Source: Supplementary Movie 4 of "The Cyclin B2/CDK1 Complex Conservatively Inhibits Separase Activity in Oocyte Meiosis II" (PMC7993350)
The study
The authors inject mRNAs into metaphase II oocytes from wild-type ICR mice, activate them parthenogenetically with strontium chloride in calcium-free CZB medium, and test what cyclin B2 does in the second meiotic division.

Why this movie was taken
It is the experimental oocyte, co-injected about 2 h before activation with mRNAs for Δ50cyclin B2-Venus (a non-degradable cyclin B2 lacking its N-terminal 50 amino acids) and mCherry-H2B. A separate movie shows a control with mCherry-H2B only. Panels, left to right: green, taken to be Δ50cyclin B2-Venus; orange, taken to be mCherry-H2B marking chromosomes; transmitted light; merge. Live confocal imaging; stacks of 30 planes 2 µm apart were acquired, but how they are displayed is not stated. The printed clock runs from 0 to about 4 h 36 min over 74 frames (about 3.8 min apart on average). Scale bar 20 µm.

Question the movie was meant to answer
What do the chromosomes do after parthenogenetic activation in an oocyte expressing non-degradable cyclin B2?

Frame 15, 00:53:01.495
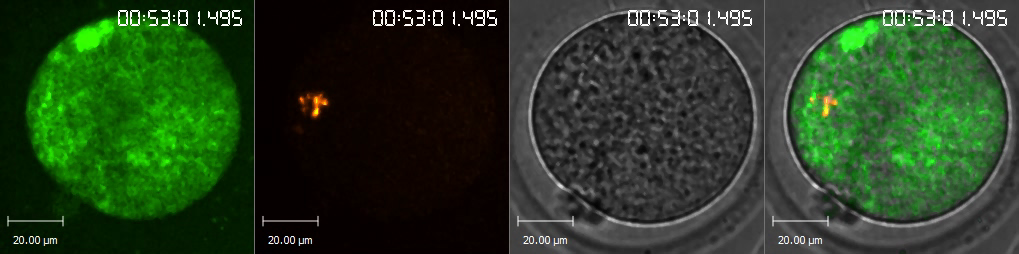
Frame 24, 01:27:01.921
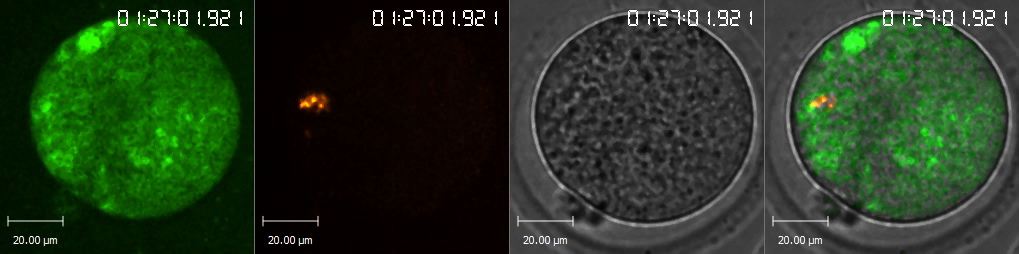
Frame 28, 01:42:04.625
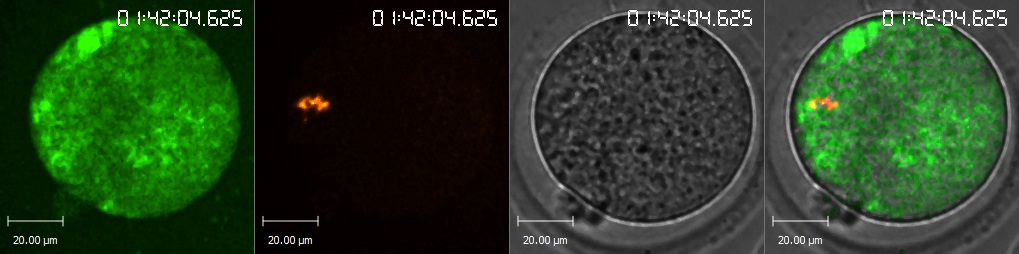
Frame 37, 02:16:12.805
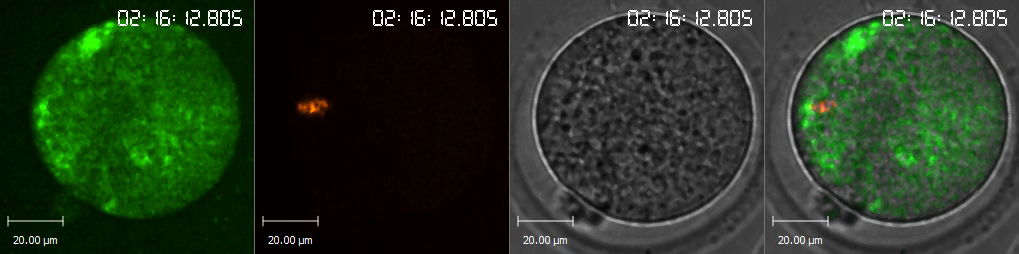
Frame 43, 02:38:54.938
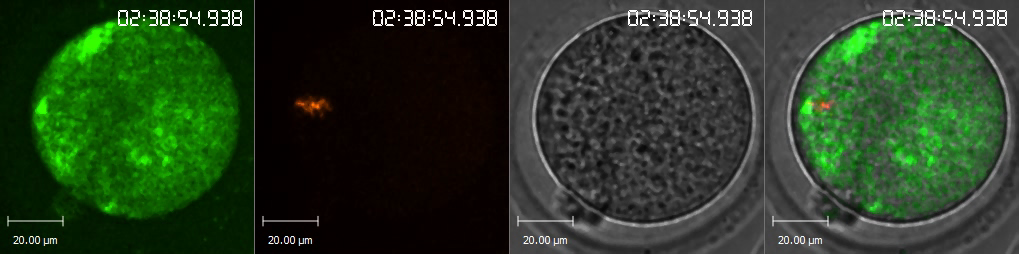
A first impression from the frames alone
A Venus focus grows at the cortex as the plate forms and fades after the plate loosens. Seen: around frames 5 to 17 there is only a thin Venus streak at this cortex. It strengthens by frames 19 to 21, when the H2B bar forms, and becomes a compact or two-lobed spot through frames 23 to 36. It is a bright wedge at frames 42 to 48, thins at frames 50 to 53, returns as a small spot at frames 55 to 61, and is hardly visible by frame 65. It lies in line with the bar's cortical end. The shared brightness cycle changes its intensity, but it also changes shape and contrast against nearby cytoplasm. Background knowledge: mouse egg chromosomes pattern the cortex above them (actin and myosin domain), and cyclin B2 has been linked to membrane compartments in other cells. Inference: the plate may gather cyclin B2-bearing membranes or cortical material at its end, making a local CDK1-rich site. The notes mention only that a spot was already present.

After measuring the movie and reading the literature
Cyclin patch beside egg chromosomes, weakly timed to them
In the one mouse egg filmed with a stable tagged cyclin B2, a small bright patch beside the chromosomes becomes clearer for about two to three hours and then fades, but its contrast does not follow the chromosome arrangement, and what the patch is remains untested.

What cannot be tested comes first. Only one egg carries this Venus-tagged stable cyclin B2. There is no Venus-alone egg, membrane marker, CDK1 reporter or image stack, so no cause can be established.

What is seen is a bright focus, 3.6-6.4 µm across, at the surface-facing end of the chromosome bar. Its contrast with nearby cytoplasm climbs from about 1.5 to about 2.0 by frames 37-62 and falls to 1.35. The movie's brightness cycle does not produce this: at equal cytoplasm brightness the peak ratio is 2.3 at frame 11 and 3.2-3.3 at frames 37 and 55. Leakage from the chromosome label does not either. The same measure in 18 other, partly overlapping stretches of cortex finds no other site that rises and falls like it (0 of 18). It lies within 2 µm of chromosomes in 44 of 45 frames, in projection and in a search window placed beside them. These results favour something particular about this place.

The proposed timing fails. The plate loosens at about frame 44, yet the focus keeps its contrast to about frame 62, more than an hour. Within frames 13-65 focus contrast and plate elongation are uncorrelated (r = 0.08; 40% of circular shifts do as well); across the whole movie r is 0.44, because both are low at the start and end. The reported thinning and return at frames 50-61 is not in the contrast, though the thresholded area does shrink.

The egg also holds clusters away from chromosomes: a mass more than 10 µm across in all 11 frames measured, and two windows with higher local contrast. This meets one of the first reader's own refutation conditions. The focus starts deeper than it ends, but about half of that change is the egg edge moving, so small movement in depth is a serious rival.

The paper describes only chromosomes. Figure 2B prints this egg with the focus unmarked; Figures 1, 3 and 4 do not show Venus cyclin. Other movies cannot repeat it. The nearest published structures opened are endolysosomal assemblies under the MII egg surface, which avoid the plate region.

I infer, at about even odds, a Venus-rich cluster lying near the plate end. A chromosome-linked focus is open; a CDK1-rich site is untested.

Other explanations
1. Chromosome-linked gathering of cyclin B2 or cortical material, about 20%. FOR: proximity (44 of 45 frames), rise and fall unmatched in 18 other windows, a known chromosome-patterned cortex. AGAINST: no relation to plate shape in the claimed interval, other clusters away from chromosomes, compact spot rather than a cap, one egg. A link not depending on plate shape is not excluded.
2. Small z or focus movement of a constant object, about 25%. FOR: egg edge shifts by about 5-8 pixels, the loss coincides with general dimming near frame 63. AGAINST: steady transmitted sharpness, H2B beside it still visible at frame 63. Not decidable without the stack.
3. Autofluorescence, about 4%. The control's green panel is black, but display scale is not stated.
4. mCherry leakage or brightness cycle alone, about 1%.

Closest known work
PMC11913445 (opened at search words), nearest: endolysosomal assemblies to 7-8 µm just under the surface of mouse MII eggs, with cytosolic constituents. Same: size class and place. Differs: no cyclin B2 in the passages read, and they avoid the metaphase-plate region, so they fit the other clusters better than this focus.
PMC2644288 (opened at search words): transient ~7 µm cortical CDC2 (CDK1) cluster in pig GV oocytes; cyclin B was absent from it. Other stage and species.
PMC3690527 (opened at search words): Cdc42-GTP in the cortex over MII chromosomes, Ran-GTP dependent. Another protein, a broad domain.
PMC3659288 (opened at search words): cyclin B2-GFP in mouse oocytes; no cortical focus in passages read.
Left as new: only that one egg shows a Venus-tagged stable cyclin B2 focus beside the plate end that rises and falls. Searches returned no such report, but they cover titles and abstracts only.

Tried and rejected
Rejected: brightness cycle, mCherry leakage, repeated frames, plate-shape coupling in the claimed interval. Withdrawn from my first version: 'an object moving outward' as a main argument (about half the depth change is the egg edge), and other sites brightening against cytoplasm as strong support (general contrast rises too). Results against my reading are kept: 0 of 18 windows match the rise and fall, 44 of 45 frames lie within 2 µm of H2B. Tracker limits: jumps at frames 4-10 and 68, fixed search window. Foci in Videos 1-2 are calcium recordings and are not counted.

